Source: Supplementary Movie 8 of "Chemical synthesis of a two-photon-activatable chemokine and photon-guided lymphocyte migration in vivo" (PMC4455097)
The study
The authors chemically made a caged, inactive form of the human chemokine CCL5 (hCCL5) that a 720-nm two-photon laser focus can uncage into active CCL5. They use it to study how T lymphocytes respond to a chemokine, including the role of PI3K.

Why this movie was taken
It is one of several single-cell examples in which a point source of active CCL5 is made beside a polarised cell, roughly midway between its front and back. A mouse CD8+ T cell, activated in culture, sits on an ICAM-2-coated dish in medium containing hCCL5. The caption mentions no PI3K inhibitor, so the cell is probably untreated. The view is a single greyscale panel that looks like transmitted light. The red cross is the current laser focus, where uncaging takes place; red dots are probably earlier focus positions. The printed clock (h:mm:ss) runs from 0:00:35 to 0:04:00 over 78 frames, about 2.7 s apart on average. Scale bar 10 µm.

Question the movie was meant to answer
When active chemokine is released at a point beside a T cell, do its shape, its protrusions and its direction of movement change, and if so how and how soon?

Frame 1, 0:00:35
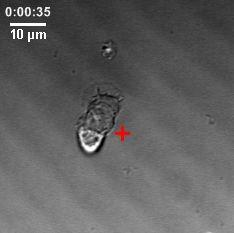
This activated CD8+ T cell is polarised for crawling, with a front and rear built from different actin machinery. At the presumed front, a thin, flat, ruffled lamella with short spikes spreads over the dish; such sheets are usually pushed out by Rac-driven, branched actin. Behind it lies the granular cell body, probably holding the nucleus. At the opposite end is a compact, rounded rear, the uropod, whose strong refractile edge suggests it is thicker and stands higher off the dish. In other T cells, RhoA and myosin II contract this rear while LFA-1 grips ICAM ligands, here ICAM-2. The cell is about 20 µm long including the thin front sheet. Its direction of travel is inferred from this shape, since one frame cannot show movement.

The experiment challenges that axis. The laser focus sits about 4 µm off one flank, near where the body meets the uropod, so active CCL5 released there should diffuse away and reach this side first. CCL5 receptors, probably CCR5, signal through Gi proteins to PI3K and Rac, among others. The cell could steer its existing front, build a new one from its flank, or ignore the source. So far, I see no clear protrusion toward the focus, and polarity looks intact.

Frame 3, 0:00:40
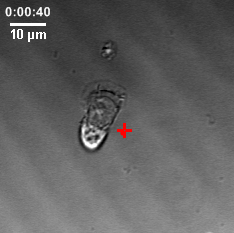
The T cell is crawling, and it moves toward its lamella, which confirms the front-rear axis that the first note could only infer from shape. In about 5 s the rounded uropod advances roughly 1 µm while the cell body moves about 1.8 µm, or about 11 and 20 µm/min. That is brisk but plausible: activated human T cells on ICAM-1 average about 5 µm/min, with momentary speeds above 40 µm/min (PMC3428288). The ruffle at the front moves ahead with the body, so protrusion and rear retraction stay coupled, though the rear is lagging a little, probably through actin assembly in front and myosin II contraction behind.

The flank facing the CCL5 source has not protruded. Its slight bulge and thin fringe near the body-uropod junction have instead drawn into a straight edge. Small folds on the opposite flank also shrink, so this looks more like ordinary streamlining during crawling than a response to CCL5. The laser focus has been moved forward by about 1 µm, keeping the source beside the advancing cell. No turn is evident yet.

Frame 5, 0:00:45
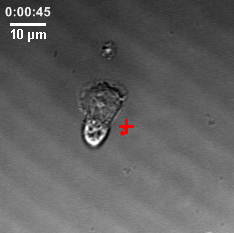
The T cell keeps crawling on its existing axis, but its front is now widening sideways, on the flank away from the CCL5 source. There the lamella fans out by roughly 1 µm and forms a frilly lobe, first visible at 0:00:43 and larger by 0:00:45. The outermost front edge barely advances, while the ruffle behind it moves forward more than 1 µm and becomes darker and more crumpled. Actin-driven protrusion has probably slowed ahead while the thicker body catches up.

The uropod advances nearly 1 µm and shifts slightly toward the source side, leaving a narrower waist behind the broadened front. This makes the cell's long axis point slightly less toward the source side. Myosin II contraction probably helps pull the rear along.

The flank facing the focus stays smooth, with no new protrusion. The far-side lobe could be spontaneous lamellar fluctuation; it gives no evidence of attraction to CCL5 so far.

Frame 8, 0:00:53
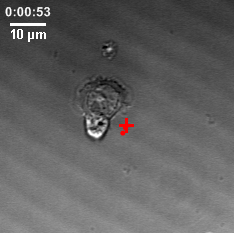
The T cell is now spreading thin lamella on both sides of its front, including the side facing the CCL5 source. A small fringe appears on that flank at 0:00:48, and by 0:00:53 it is a veil reaching about 1.5 µm further out, with a short spike near its rear margin. This is the first protrusion on the source side, and it is probably actin-driven. CCL5 signalling through Gi and Rac could be promoting it, but the far-side lamella widens by a similar amount or more, so a general fanning of the front explains it equally well.

The existing axis still drives movement. The uropod advances about 2.3 µm in 8 s while the leading edge gains only about 1 µm, so the cell shortens and its body rounds up ahead of a sharper waist. Myosin II contraction, with release of rear adhesions, is a likely cause. The source now lies beside the uropod, behind the new veil, and the cell has not turned toward it.

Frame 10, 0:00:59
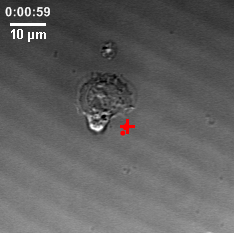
The T cell's protrusion is now becoming lopsided in favour of the CCL5 side. The source-side lamella extends about 1 µm further in 6 s, while the far-side fringe draws in by a similar amount. This weakens the earlier idea of symmetrical fanning, although a spontaneous sideways shift of the front remains possible.

The source-side veil is also maturing. By 0:00:56 ruffles spread into it and its rear margin sharpens into a spike. By 0:00:59 granular material fills much of it, and a thin fringe replaces the straight flank between spike and uropod. That margin has moved slightly rearward, toward the focus, against the cell's travel. Local Gi signalling to Rac, perhaps through PI3K, could be driving actin assembly here, with cytoplasm following.

The old axis persists: the front still advances about 1 µm, and the uropod moves up about 2 µm, narrowing as it shortens, probably through myosin II contraction. The cell is biased toward the source but has not yet turned.

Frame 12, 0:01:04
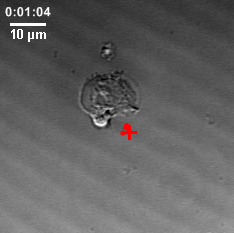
The T cell is strengthening its source-side lamella while its old front nearly stalls. The outer edge and spike on the CCL5 side move out about another 1 µm in 5 s, and the spike lengthens into a sharp, dark fold or rib with ruffles along its rear margin. On the far flank the frilly fringe disappears, leaving a smooth rim. This continuing asymmetry fits a Rac-driven actin bias toward CCL5, although the growth is still mainly sideways: the thin fringe nearest the focus has not clearly advanced.

The uropod moves up about 2 µm while the front gains 0.5 µm or less, so the rear shrinks into a small knob and the cell rounds up. Myosin II contraction probably drives this, and it need not mean polarity is being lost. The uropod also shifts slightly toward the source side.

The focus has been moved rearward by about 1.5 µm and now lies just behind the level of the uropod tip, so following it would require a sharp turn. The cell has not yet made one.

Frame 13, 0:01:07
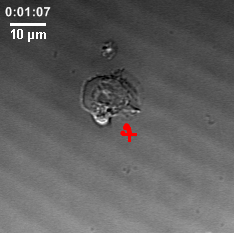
The T cell is now shifting its whole outline toward the CCL5 side, while its original front makes almost no headway. In under 3 s the far flank draws in by about 0.4 µm and becomes straighter and more angular. At the old front, the frilly ruffles thin out on the far side and persist mainly toward the source side. Protrusive actin activity therefore seems to be redistributing around the front, probably through local Gi-Rac signalling, although a spontaneous swing of the lamella could look similar.

The source-side spike moves about 0.5 µm both outward and rearward, and the thin fringe between it and the uropod becomes more textured and edges slightly toward the focus. This is the first hint of growth toward the source rather than just sideways, but it is small and needs to persist.

The uropod still advances, by only about 0.5 µm, so rear retraction may be slowing. It remains compact, and the cell has not yet turned.

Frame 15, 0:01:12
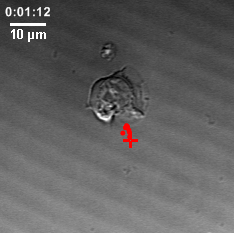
The T cell is now turning: its body travels sideways toward the CCL5 flank instead of along the old axis. In about 5 s the far flank and granular body shift roughly 1.5-2 µm, while on the source side the lamella spreads about 2 µm outward into a broad, thin arc. The old front loses its frilly ruffles and leaves a smooth rim ending in one spike. Actin assembly has probably shifted around the existing front, consistent with local Gi-Rac signalling, rather than starting in a separate new front.

The far flank is taking on rear-like features. It has become smooth, with a pointed corner trailing a short thread, probably a retraction fibre at a lingering adhesion. The uropod flattens into the body and swings about 1 µm sideways while still moving almost 1 µm forward, suggesting that rear contraction is being reoriented too, but less than the body.

The fold moves about 1 µm outward and 1 µm rearward, and the fringe nearest the focus widens, so the earlier hint of growth toward CCL5 has persisted. The focus has moved back another 1.7 µm; the cell still heads mostly beside it.

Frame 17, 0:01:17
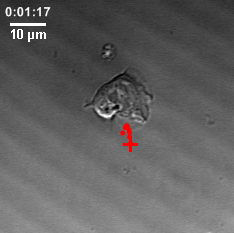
The T cell's turn is progressing, with its leading lamella now steering back toward the CCL5 source. In 5 s the source-side fold moves about 1.5 µm rearward but only about 0.5 µm outward, and a faint veil beyond it advances about 1.5-2 µm toward the focus. Elsewhere, the source-side rim gains about 1 µm and its smooth arc becomes ruffled and spiked. Growth biased toward the source strengthens the case for local Gi-Rac signalling over a random swing of the front.

The opposite flank keeps acting as a rear: its upper part draws in by about 2 µm into a taut oblique edge, probably under myosin II tension. The thread's tip stays nearly fixed as its base pulls away, supporting the idea of an adherent retraction fibre.

The uropod remains distinct and becomes rounder, so the earlier flattening was not dissolution. It still advances almost 1 µm along the old axis, suggesting that the rear is reorienting more slowly than the front.

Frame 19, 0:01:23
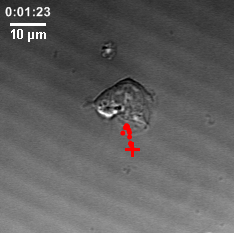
The T cell is dismantling its old front while building toward CCL5, so protrusion is being relocated rather than added. By 0:01:20 the spike at the old apex is gone and the lamella beside it has drawn in, leaving a smooth, dark, taut rim. By 0:01:23 this apex has pulled back about 1 µm. Rac activity has probably fallen there, allowing myosin II contraction to dominate; competition for a limited pool of actin regulators, or membrane tension from the new lamella, could contribute.

Toward the focus, the thin veil advances about 1.5-2 µm in 6 s, and the fold behind it follows by roughly 1 µm. Most growth now points back toward the source, which has been moved about 1.5 µm farther away, so a random swing of the front is less likely.

The uropod has nearly stopped advancing along the old axis. It flattens and shifts about 0.5-1 µm sideways, and remains distinct, so the turn is reorienting existing polarity without abolishing the rear.

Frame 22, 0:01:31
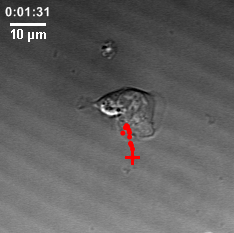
The T cell's old front has now become part of its trailing side. Its apex pulls back about 2.5 µm toward the source in 8 s, and joins the far flank in one smooth, dark arc. Probably myosin II contraction is hauling in this margin while actin assembly continues opposite it.

On the CCL5 side, the lamella advances about 1-1.5 µm toward the focus, and granular material fills in behind. The sharp fold opens into a rounded rim, and a faint fringe widens beside the uropod. Body contents and margin are moving together, so this is migration rather than just edge fluctuation.

Steering is not yet precise: from 0:01:25 a very thin sheet also spreads about 2-3 µm sideways, not at the focus. Protrusion may be spread across a broad Rac-active sector, or this part may be spontaneous.

The uropod stays distinct and shifts about 1 µm sideways, still lagging the turn. The thread behind it becomes fainter and broader, and its outer end moves about 1.5 µm away from the cell while its base moves less than 1 µm the other way. A purely passive retraction fibre would lengthen only at its base, so this tail may be spreading membrane over the dish or swinging partly off it. The source has retreated another 2 µm, faster than the cell follows.

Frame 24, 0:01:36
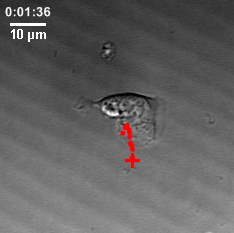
The T cell is now extending its new front toward the CCL5 source faster than its trailing side follows. The source-side margin advances about 2-2.5 µm in 5 s, and its sharp dark rim breaks up by 0:01:33 into a thin, frilly fringe, which suggests renewed actin-driven ruffling. The focus has moved away by less than 1 µm, so the cell is closing on it, though the front still lies somewhat to one side.

The sheet that had spread sideways stops advancing, so protrusion is becoming more focused. Gi signalling to Rac may be strengthening on the side facing the source, while less stimulated lamella loses out.

The old front and far flank advance about 1-1.5 µm as one broad, taut arc lying across the new direction of travel, probably under myosin II tension. The uropod barely moves; it loses some of its bright refractile edge and its boundary with the body blurs, so it may be flattening or merging into this wider rear. The faint tail behind it stays extended.

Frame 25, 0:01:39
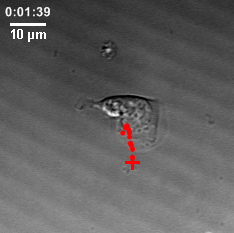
The T cell is organising its new front into one broad, continuous lamella that still gains on the CCL5 source. In about 3 s the thin leading veil advances roughly 1.4 µm while the focus moves back only about 0.5 µm, leaving a gap of around 3 µm. The frilly fringe smooths into a rounded arc running from the side facing the source into the lateral sheet. That sheet edges out again by about 0.5 µm, so the narrowing of protrusion I suggested last time was at most a pause. Rac-driven actin assembly probably still spans a wide sector, strongest toward the source.

The granular body is moving into the new front: the fold that separated it from the lamella disappears, and granules spread across that boundary.

The trailing arc advances only about 0.7 µm, so the cell lengthens along its new direction. The uropod keeps its bright edge and barely moves, which makes its complete loss into the wider rear less likely for now. The tail's outer end stays in place.

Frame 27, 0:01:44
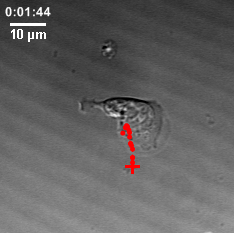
The T cell is now following the retreating CCL5 source with its new front, at a pace close to its original crawl. In 5 s the leading veil advances about 1.3 µm while the focus moves back about 1.1 µm, so the gap stays roughly constant. The lateral sheet widens by about 0.5 µm, and the fold behind it bows outward, so protrusion remains broader than the source direction. Granules and curved folds crowd into the lamella, showing that body contents follow the Rac-driven front.

The fringe beside the uropod has drawn in slightly, leaving a sharper margin with a dark crease, probably contracted or detached there. The trailing arc advances about 0.8 µm, still less than the front.

The uropod hardly travels, but its bright edge dims and shortens steadily and its bulge becomes less distinct. This revives the idea that it is flattening into the new rear. Its tether stays anchored, and the tip sharpens into a crosswise bar, possibly under increasing tension at a remaining adhesion.

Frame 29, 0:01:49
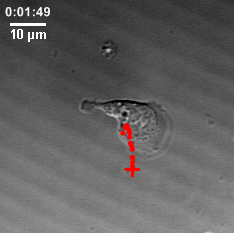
The T cell is losing its old uropod as a separate bulge, drawing it into a tapered tail. Over 5 s the rounded outline and bright edge give way to a cone running smoothly into the tether, which supports the idea that the uropod is merging into the new rear. The tether's crosswise tip swells steadily into a knob about 3-4 µm long, while its outer edge stays nearly fixed. This is probably an adherent tail holding membrane or cytoplasm, perhaps squeezed there by contraction, although partial lifting off the dish could also make it look larger.

The front keeps following CCL5. The veil advances about 1 µm while the focus retreats about 0.8 µm, so the gap barely changes. The lateral rim also gains about 0.8 µm, so protrusion remains broad, but the source-side margin extends into a smooth, thin sheet beyond the former crease. A dark granule and the trailing arc move about 0.7-0.8 µm the same way, so body and rear are following.

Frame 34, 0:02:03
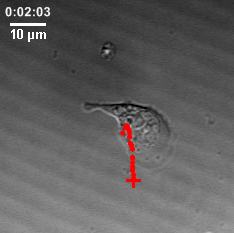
The T cell is settling into its new polarity, chasing the CCL5 source while its rear tightens. Over about 14 s the leading veil advances nearly 3 µm and the focus retreats about 3 µm, so the cell keeps pace at roughly 12 µm/min, close to its original crawl. A dark granule in the body moves about 2 µm the same way. The clear lamella ahead of the granular body becomes distinct, with a few small dark spots, possibly vesicles, inside it from 0:01:57.

Protrusion is at last narrowing. From about 0:02:00 the rearmost part of the lateral sheet draws in and becomes a thick, dark rim continuous with the trailing arc, while the veil nearer the source persists. Rac activity has probably fallen there, letting myosin II tension take over.

The tail's knob shrinks and its outer end, previously fixed, slips about 1 µm toward the body. The neck and adjoining flank become smooth and taut, so contents are probably draining forward as the remaining adhesion weakens under tension; it has not yet released.

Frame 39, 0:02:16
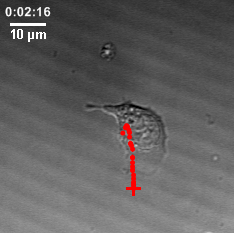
The T cell is aiming its new front more directly at the CCL5 source by trimming one side and extending the other. Over 13 s the lateral lamella draws in by about 2 µm, and its dark, contracted-looking rim extends further toward the front. On the opposite flank, the margin pushes out about 1-1.5 µm as an irregular fringe. Rac-driven actin assembly has probably declined laterally and risen nearer the source, with myosin II restraining the losing side.

The faint leading veil advances about 1.5 µm while the focus retreats about 2.2 µm, so the cell is slower than before and falls slightly behind. The body's front boundary sharpens and follows by about 1 µm, but the dark granule and trailing arc move only about 0.5 µm. The spots in the lamella vanish by 0:02:05, so they may have been transient or left focus.

The tail thins from its neck outward into a narrow tether as its thick base recedes, consistent with contents draining into the body. Its outer end slips only about 0.5 µm; this lingering adhesion may be holding the rear back.

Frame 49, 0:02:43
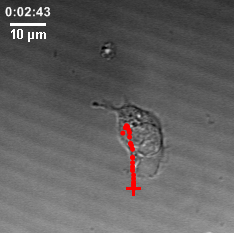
The T cell has become a compact, elongated crawler pointing toward the CCL5 source, but its leading edge stalls just short of it. The focus stays put for these 27 s. The veil advances about 1.5-2 µm by roughly 0:02:29, then holds about 3 µm short and slightly to one side. Front and source flank fold into thicker, sharper margins. A flatter gradient or receptor desensitisation near the source could limit further protrusion; continued uncaging cannot be confirmed.

The source-side fringe noted last time has retracted into a taut edge, so it was transient, and the lamella narrows to about 6 µm. Myosin II tension probably now restrains both flanks.

The body catches up by about 2 µm, and a rounded compartment, probably the nucleus, appears clearly behind the lamella with granules crowded behind it. That order, lamella, nucleus, then organelle-rich rear, is typical of crawling T cells, and suggests the interior has aligned with the new axis. The tail's knob slips about 2 µm toward the body, faster overall than before, but remains attached.

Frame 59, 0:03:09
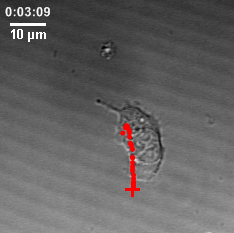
The T cell's front remains stalled beside the nearly stationary CCL5 source while its body keeps moving up behind it. The leading edge gains almost 1 µm by 0:02:48, then holds about 2.5 µm short of the focus. The presumed nucleus keeps advancing; its front boundary moves a little under 2 µm, compressing the clear lamella to roughly four-fifths of its length. Actin assembly in front may be balanced by retraction, while rear contraction probably still pushes contents forward.

Side protrusion is still tested and discarded. On the flank away from the source, a thin veil reaches out to a pointed corner by 0:02:51, then draws back about 1 µm into a dark, ruffled rim. Probably Rac activity flickered there and myosin II tension prevailed. The source-side flank becomes bumpy, without a sustained new front.

The tail straightens and its shrinking knob slips about 1 µm, but remains attached, so rear adhesion may also limit progress. The axis toward CCL5 persists even as advance slows.

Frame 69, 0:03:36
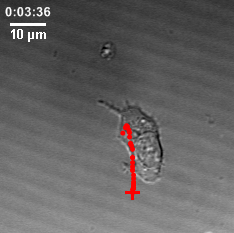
The T cell resumes slow forward crawling, but its front is now heading past the CCL5 source rather than straight at it. The lamella extends about 1 µm by roughly 0:03:23, then holds or slips back slightly as its faint edge sharpens into a smooth, rounded rim. It has also shifted away from the source, so the nearest front margin is now about 4 µm from the focus, which retreated less than 1 µm. Protrusion may be poorly restrained on the far side, or Gi signalling may be less directional here, perhaps through receptor desensitisation.

The source-facing flank has lost its bumpy fringe and become a taut, concave edge, probably under myosin II tension. A spiky tuft appears beside the lamella on that side, but it sits on a small speck that has lain on the dish since the start. A new dark prong rises next to the speck only from about 0:03:23, so the flank has probably left or extended a little membrane caught on it. Its fixed position therefore says little about CCL5.

The presumed nucleus moves forward about 1 µm and narrows to an oval, as if squeezed by the flanks. Short spikes, probably retraction fibres, sharpen at the rear, and the thinning tail remains anchored.

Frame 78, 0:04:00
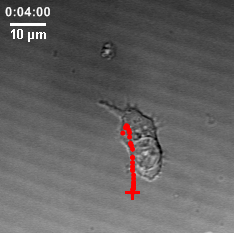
The T cell stops advancing at its front while its rear and nucleus keep closing up, so the slow crawl noted last time was brief. Over 24 s the leading edge draws back by roughly 0.5-1 µm, and by 0:03:52 its smooth rim has become darker, bumpier and more pointed. The focus stays put, leaving the nearest margin almost 5 µm away. Actin assembly has probably fallen below retraction, perhaps through receptor desensitisation or weak directional signalling; whether uncaging continues is unclear.

The presumed nucleus's rear boundary advances about 1.5 µm and its outline becomes rounder, shortening the lamella, though a focus change may sharpen that boundary. The rear margin follows by about 0.5 µm, and the flank away from the source draws in beside the granules, leaving fine spikes, probably retraction fibres. Myosin II contraction fits this squeezing. The prong beside the source-side speck shrinks back until little more than the speck remains, so it was a brief snag or protrusion, not a new front. The tail remains anchored.

The cell ends with the axis gained by its turn toward CCL5 intact, but short of the source.

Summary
A crawling T cell couples a thin protrusive front, probably built by Rac-driven actin, to a contractile rear, probably driven by myosin II. This cell first crawled away from the level of the CCL5 source, uropod trailing (0:00:35-0:00:45). Its lamella then fanned to both sides (0:00:48-0:00:53) and became biased toward the source flank from 0:00:59, while the old front stalled. The body began moving sideways by 0:01:12, and the lamella curved back toward the focus by 0:01:17. The old front retracted from about 0:01:20 and became trailing margin by 0:01:31. The uropod lagged, then merged into an adherent tail by 0:01:49. The repolarised cell followed the retreating source at about 12 µm/min until 0:02:03, then slowed and narrowed. From about 0:02:29 it mostly stalled, with small advances and retractions, while nucleus and rear closed up. It ended nearly reversed, about 5 µm short of the focus, its tail still attached.

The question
Yes: shape, protrusions and direction all changed. The source-side lamella appeared at 0:00:48, outgrew the other side by 0:00:59 and led a turn visible by 0:01:12; comparing 0:00:35, 0:01:04, 0:01:31 and 0:02:03 shows the near-reversal. The existing front appears to have swung round, without a separate new front or lasting loss of polarity; polarised neutrophils also often make such a U-turn (PMC8595366). The movie answers "whether" and "how" fairly clearly for this cell, but "how soon" only partly: the focus is marked from the first frame and uncaging onset is not shown. Timing also varies between cells: in the study's Supplementary Movie 9, a cell with the source beside it kept its old polarity for about 5 min before sending a protrusion toward it. Following the retreating source supports attraction, but one cell without a no-uncaging or laser-only control cannot prove CCL5 caused it, and PI3K's role is untested.

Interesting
First, the rear lagged behind the front: the uropod kept advancing along the old axis until about 0:01:17, though it swung toward the source side from about 0:00:59, and it merged into the tail only by 0:01:49. CCL5 may steer the front directly, with the rear following mechanically. In neutrophil-like cells, RhoA and myosin II make a strong rear refractory to receptor input, and myosin relocates after Cdc42 activity changes (PMC8595366). I am fairly sure of the order, less of the cause. Imaging Rac activity and myosin II together, with and without ROCK inhibition, would test it.

Second, the tail began as a short thread, but its outer end moved about 1.5-2 µm away from the cell between 0:01:20 and 0:01:36, swelled into a knob by 0:01:49, then thinned and slipped about 5 µm toward the body without releasing. Membrane and contents may be squeezed out and drained back, with LFA-1 holding the tip. Swinging or lifting off the dish could mimic both outgrowth and swelling, so confidence is moderate. Membrane and cytoplasm dyes, interference reflection imaging and LFA-1 blockade would help.

Third, the front stalled 2.5-5 µm from a nearly stationary source. Receptor desensitisation, a flatter gradient, ended uncaging or the anchored tail could explain this; confidence in any one is low. Moving the source again, tracking receptor internalisation or cutting the tail would separate them.

